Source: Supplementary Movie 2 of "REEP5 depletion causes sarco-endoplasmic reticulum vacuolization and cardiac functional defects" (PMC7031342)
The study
The authors ask what REEP5 does in heart muscle cells. They lower or remove it in cultured mouse heart cells, in mice, and in zebrafish embryos (by morpholino or CRISPR/Cas9), and examine cell structure and heart function.

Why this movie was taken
It is a control embryo at 96 hours post fertilization, filmed for comparison with embryos injected with REEP5 morpholino. It is a single-panel bright-field movie with no fluorescent marker, so colours report no protein. The methods give a Zeiss AXIO Zoom V16 at ×63 and PTU treatment to remove pigment. The frames carry no label, clock or scale bar, and the frame interval is not given. Some frames are repeats (504 frames, about 214 distinct). The supplement lists this movie as a ventral view, but the frames look like a side view, as listed for Supplementary Movie 1; the two control movies may be swapped.

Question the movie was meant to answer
How do the atrium and ventricle beat relative to each other in a control embryo, how are the chambers arranged, and how does blood move?

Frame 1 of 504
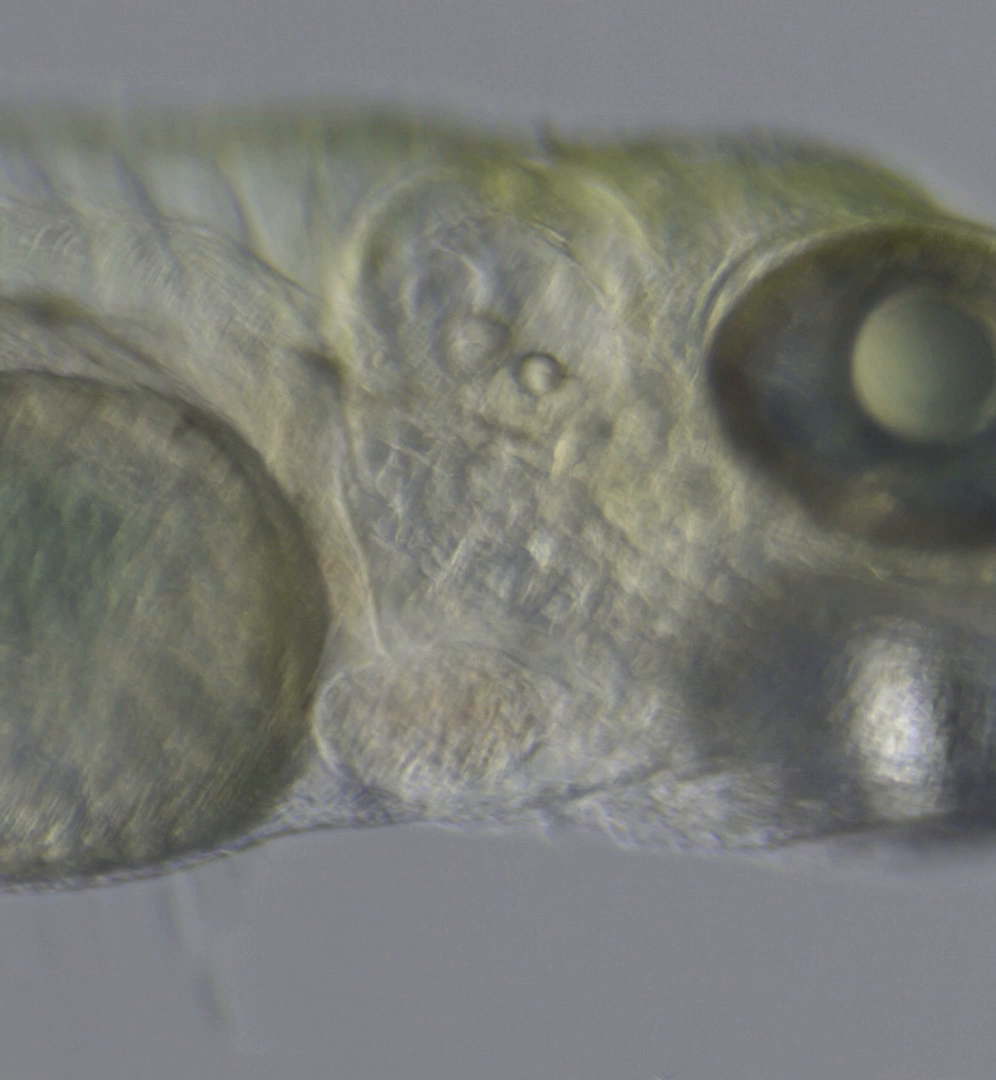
This is the two-chambered heart of a living 96-hpf zebrafish, lying in the pericardial cavity between the yolk and the lower jaw. In the larval heart, venous blood enters the atrium through the sinus venosus, passes the atrioventricular canal into the ventricle, and leaves through the outflow tract toward the gills. Pacemaker cells at the inflow start each beat; conduction slows at the canal, so the atrium empties before the ventricle contracts (PMC7914448). Each cardiomyocyte shortens when calcium enters and more is released from the SR, then relaxes as calcium is pumped out. REEP5 sits in that SR membrane, so this control sets the normal rhythm against which REEP5 loss will be judged.

The otic vesicle with its two otoliths and one eye face the camera, while a dark body below that eye may be the opposite eye out of focus, so the embryo may be rolled between a side and a ventral view. The heart is filled with blood, seen as a haemoglobin-tinted mass inside a smoothly bowed wall against the yolk. The chambers overlap and their border is unclear, so this single moment does not say whether that end is atrium or ventricle. A tinted strip along the yolk's front edge is probably venous blood returning in the common cardinal vein. The pericardium fits closely, without obvious oedema. One still cannot establish the beat phase.

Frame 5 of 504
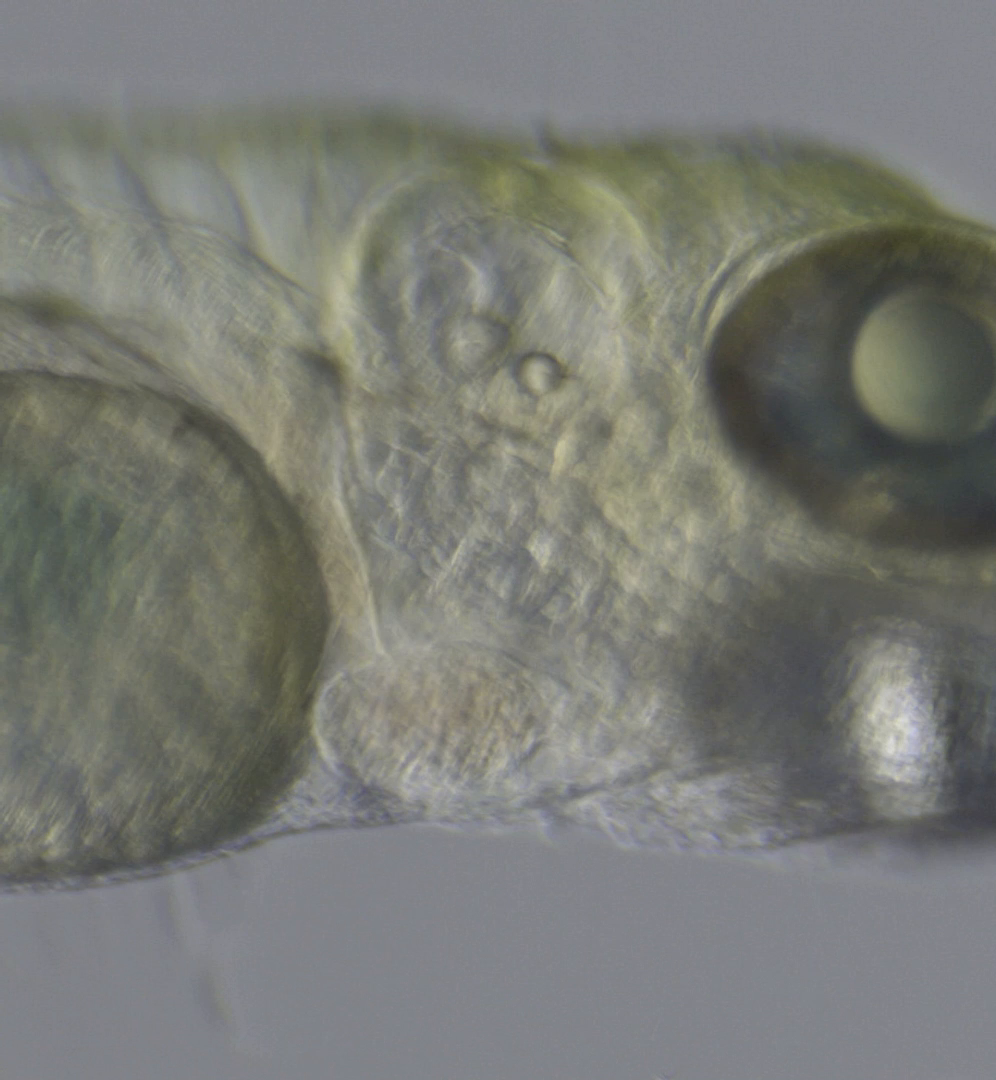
The heart does not visibly change over these frames: the blood keeps its tint and mottling, the bowed wall against the yolk holds its curve, and the probable venous channel stays tinted. Red cells should shift or tumble in a beating heart even between contractions, so their unchanged pattern means this is most likely one moment of the beat repeated, not a pause in flow.

Chamber filling and emptying therefore cannot be judged yet. The still wall also means that it could be pericardium rather than myocardium; only inward movement during a beat would settle that.

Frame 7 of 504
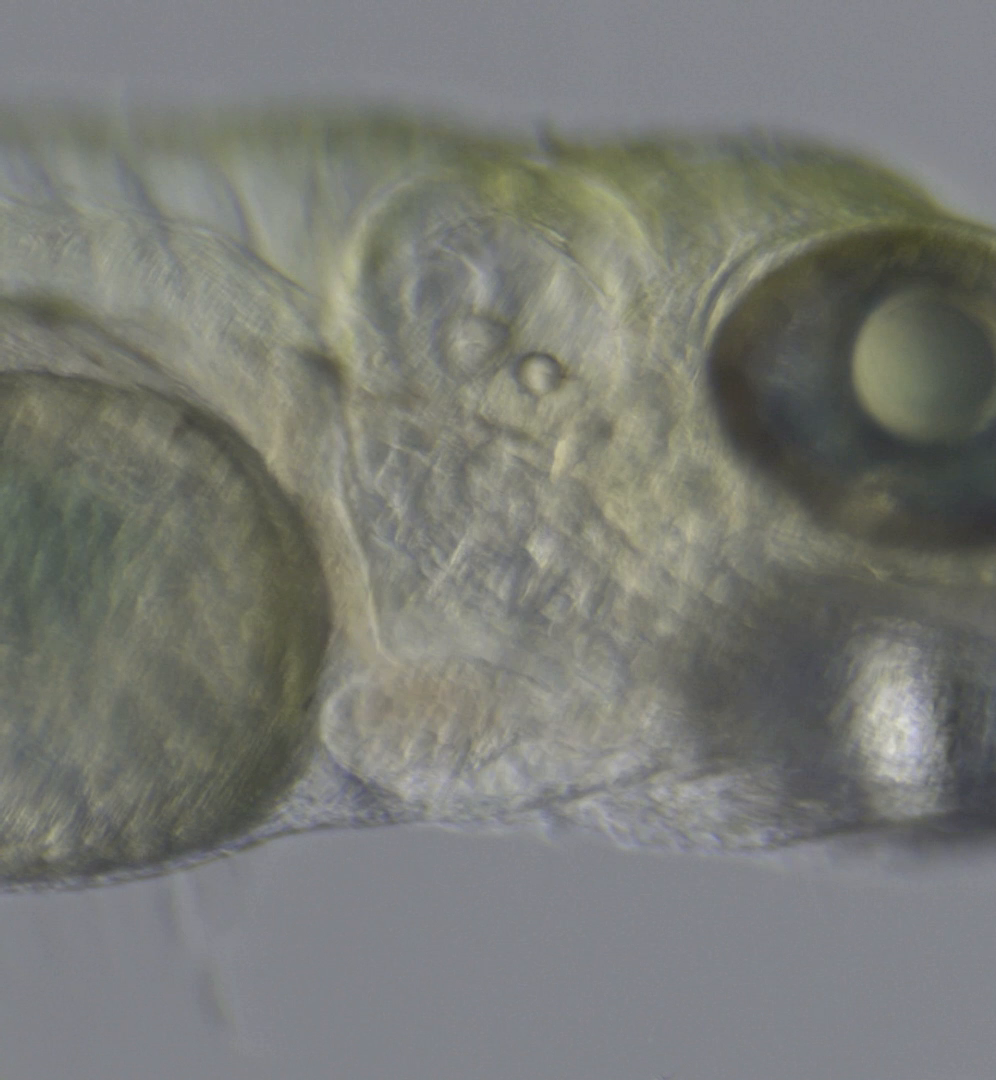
A heart chamber now contracts, the first clear systole in these frames. Blood leaves the ventral, jaw-ward part of the heart, which pales, while a faint tinted patch appears farther toward the jaw and tint gathers dorsally, beneath the mouth of the probable venous channel. One reading is that the ventricle is ejecting toward the outflow tract while the atrium, lying dorsally, fills.

The wall facing the yolk has pulled away only a little and the heart's underside has risen, so blood is already moving out before this end shortens far. The inward movement shows that the wall is myocardium, or is pulled by it, rather than passive pericardium. The change falls between two successive images and the new image then repeats, so neither the speed of shortening nor a pause can be read.

Atrial emptying into a jaw-side ventricle is still possible; the next phase, in which one region fills as the other empties, should help decide.

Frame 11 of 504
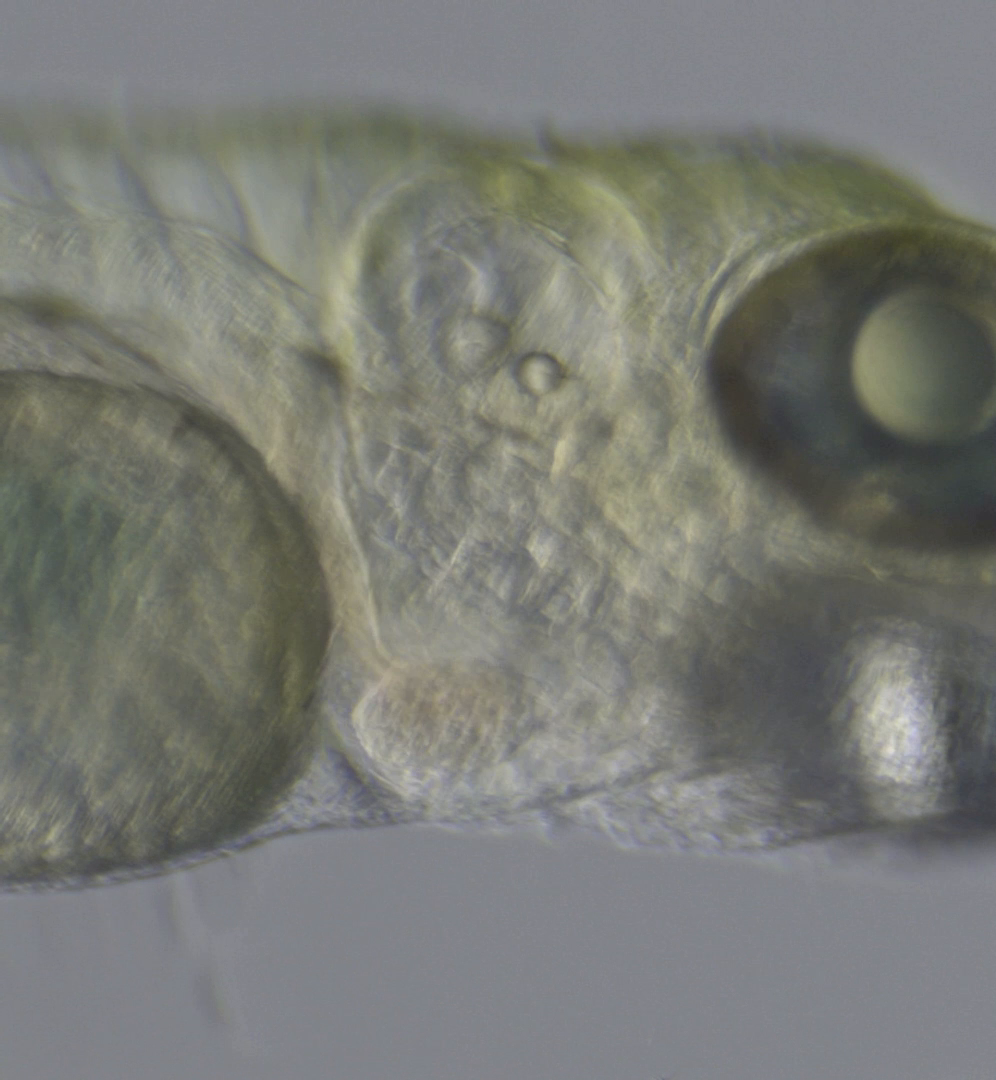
The contraction goes further: the heart wall draws well in from the yolk and the blood gathers into a compact, rounded, more deeply tinted mass. Most of the wall's inward travel so far falls in this step. A thin curved line stays behind near the wall's old position. It is probably pericardium across a fluid-filled gap, which strengthens the case that the moving wall is myocardium, though the edge of a deeper chamber could look similar.

Blood in the probable venous channel appears continuous with this mass, while the fainter patch toward the jaw has paled. This fits an atrium filling from the sinus venosus as the ventricle, probably the pale ventral part, nears end-systole; ventricular shortening may help draw blood in. The mass could instead be a ventricle just filled by atrial contraction, since no valve is visible.

The jaw-side patch fades as this wall moves farthest, so the yolk-facing end probably goes on shortening after the strongest outflow has passed. The heart looks unchanged until the last step, so these are probably repeated frames, and no real pause in the beat can be timed from them.

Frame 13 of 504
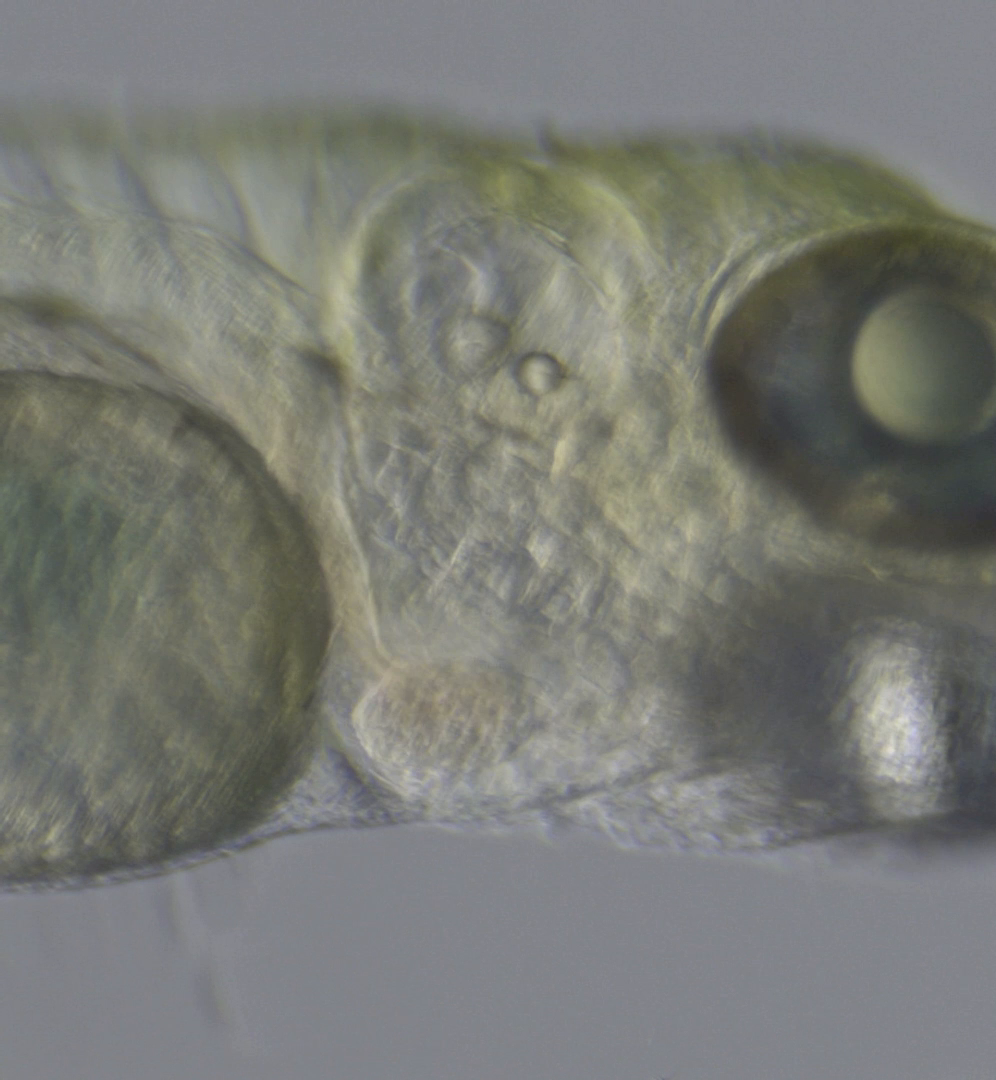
The heart shows no visible change over these frames: the contracted wall stays drawn in from the yolk, the blood mass keeps its rounded outline, and the tinted venous channel still runs into its dorsal side. Even the fine mottling within the blood, which comes from groups of red cells, keeps its pattern. In a beating heart, red cells should shift or tumble even when the wall pauses briefly, so this is most likely one moment of the beat repeated rather than a sustained systole or a stop in flow.

The stillness therefore says nothing about how long these cardiomyocytes stay shortened or how fast their SR takes calcium back up. It also leaves open whether the tinted mass is an atrium filling from the vein or a ventricle just filled; the next real change, showing where this blood goes, should help separate the two.

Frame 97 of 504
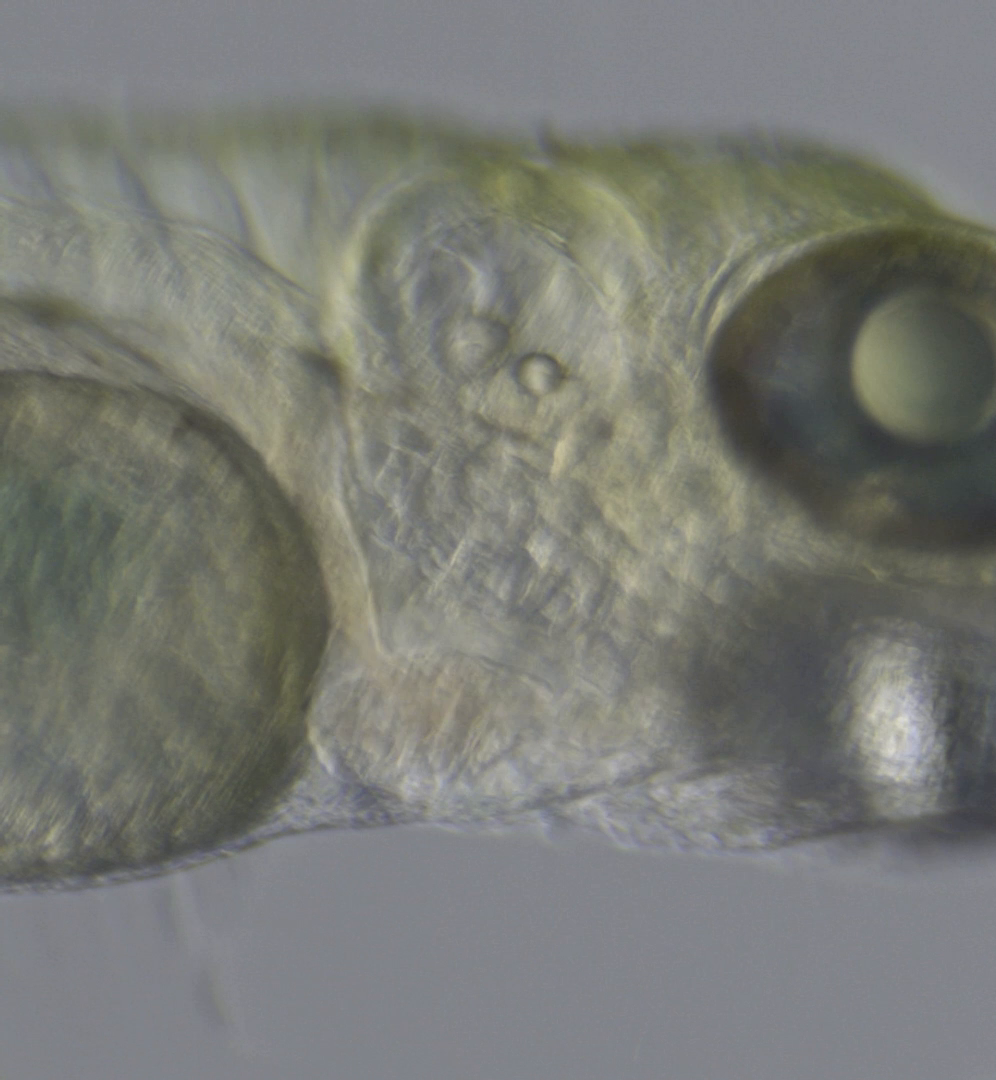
The heart keeps up a repeating beat, and about five cycles after the last note it still contracts to the same shape and refills fully. In the latest cycle blood shifts from region to region in order. With the wall drawn away from the yolk, the dorsal part beneath the probable venous channel is full. As the wall swings back, the blood is smeared smooth, probably because it moves fast during the exposure, while the dorsal part pales and tint extends into the jaw-ward part. Then mottling returns, the jaw-ward part pales, a faint patch appears toward the jaw, and tint builds again by the vein. This order fits a dorsal atrium filling a ventricle that then ejects toward the outflow tract. The relaxation shows that the earlier stillness was not arrest. Underneath, the SR and membrane transporters are presumably clearing calcium between beats, letting the cardiomyocytes lengthen.

If the image is not mirrored, we see more of the embryo's right side, where the looped ventricle normally lies (PMC7914448), which favours a ventricular origin for the moving wall. The border between chambers remains unseen, and with only about three distinct images per beat, atrioventricular delay cannot be measured within one cycle. The venous channel remains blood-filled, and no oedema has developed.

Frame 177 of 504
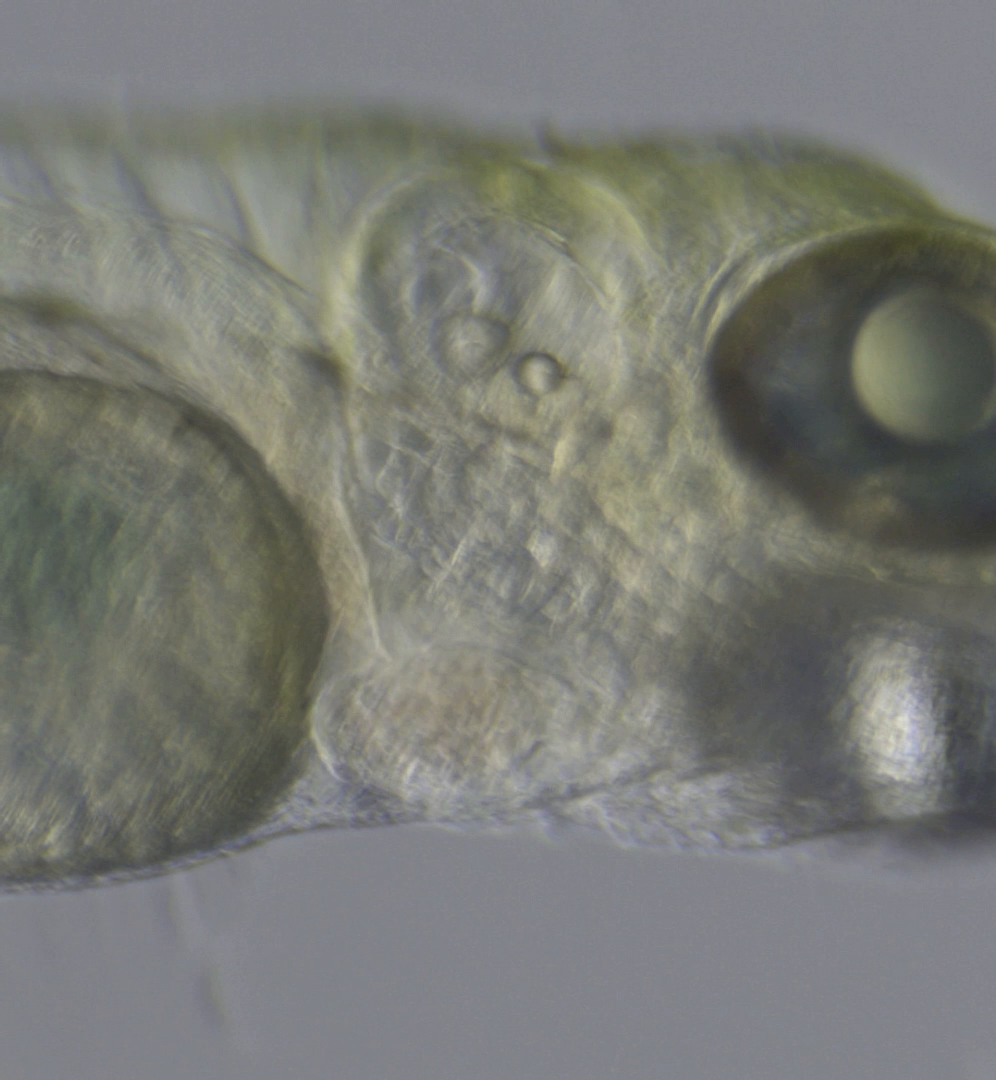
The heart keeps a steady beat, with contraction depth and refilled size about the same some five cycles later and no oedema, so these cardiomyocytes still shorten and relax well.

This cycle again shows the blood movement. The wall draws in first while the jaw-ward part of the heart turns paler and the faint patch toward the jaw begins to fade. With the wall still in, blood then concentrates beneath the mouth of the venous channel. When the wall springs back to the yolk, the dorsal region by the vein turns pale and the tint lies further into the heart, toward the jaw. This staggered exchange supports an atrium filling from the vein during ventricular systole, then passing blood into the relaxing ventricle. Valves probably prevent backflow, but neither they nor the atrioventricular border can be seen. One chamber filling directly from the vein is less likely, because the two regions fill and empty at different times, and distinct images within one cycle are too few to time the delay.

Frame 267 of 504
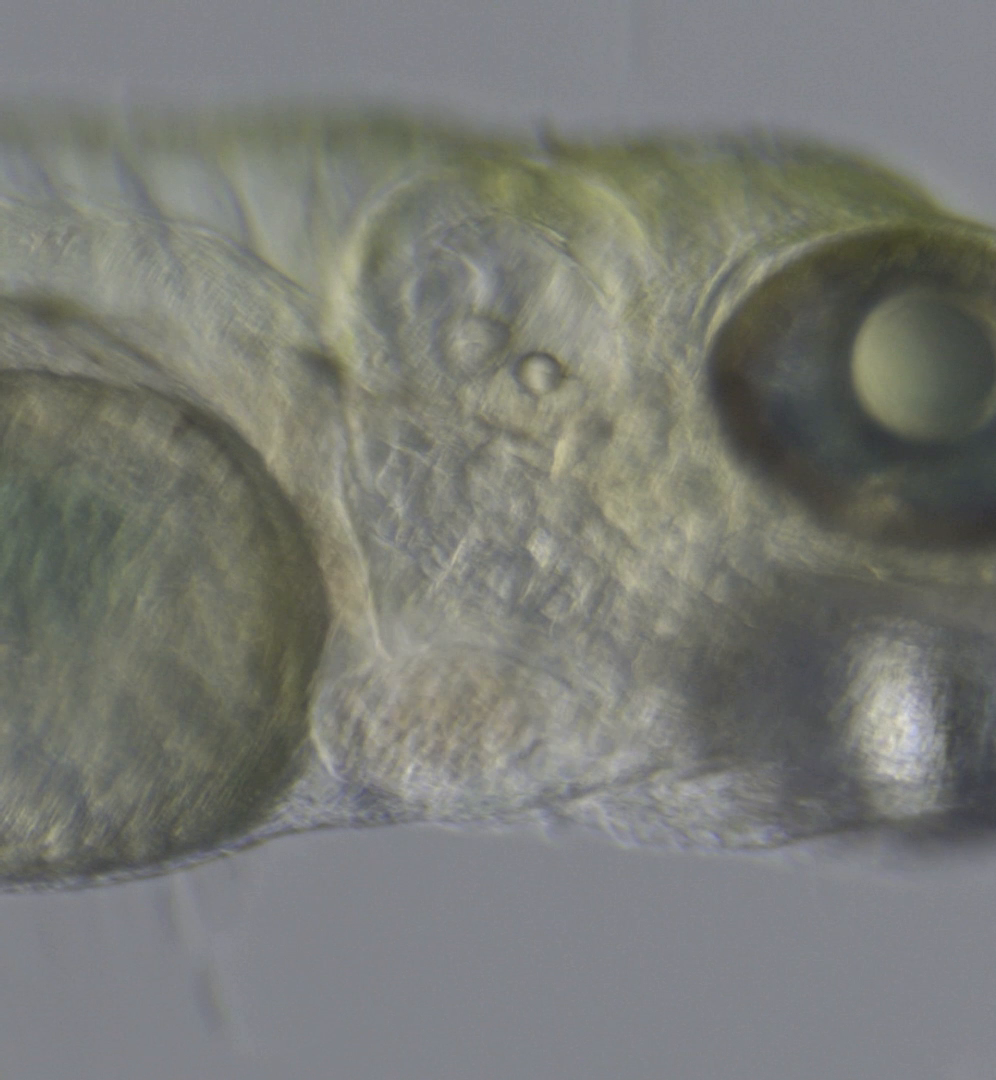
The heart keeps the same beat about six cycles later: its wall draws in to about the same depth, returns to the same refilled position against the yolk, and the pericardium shows no obvious swelling. This gives no sign of failing contraction or relaxation, so calcium release and reuptake are probably still well matched in these cardiomyocytes.

This cycle catches the wall at two depths, as expected if shortening is gradual and sampled twice. The wall is first seen partway in, with blood beneath the venous mouth and a pale ventral part. It is then farther in as the blood forms a rounded, deeper-tinted mass. A chamber emptying by itself should hold less blood, so the deepening tint supports a second chamber, probably the atrium, filling during ventricular systole. On recoil that dorsal blood thins and the jaw-ward part of the heart fills, as an atrial stroke into a relaxing ventricle would do. Overlapping or crowded red cells could mimic part of this. Recoil falls within one sampled step, so repeated frames prevent comparing contraction and relaxation speeds in this beat.

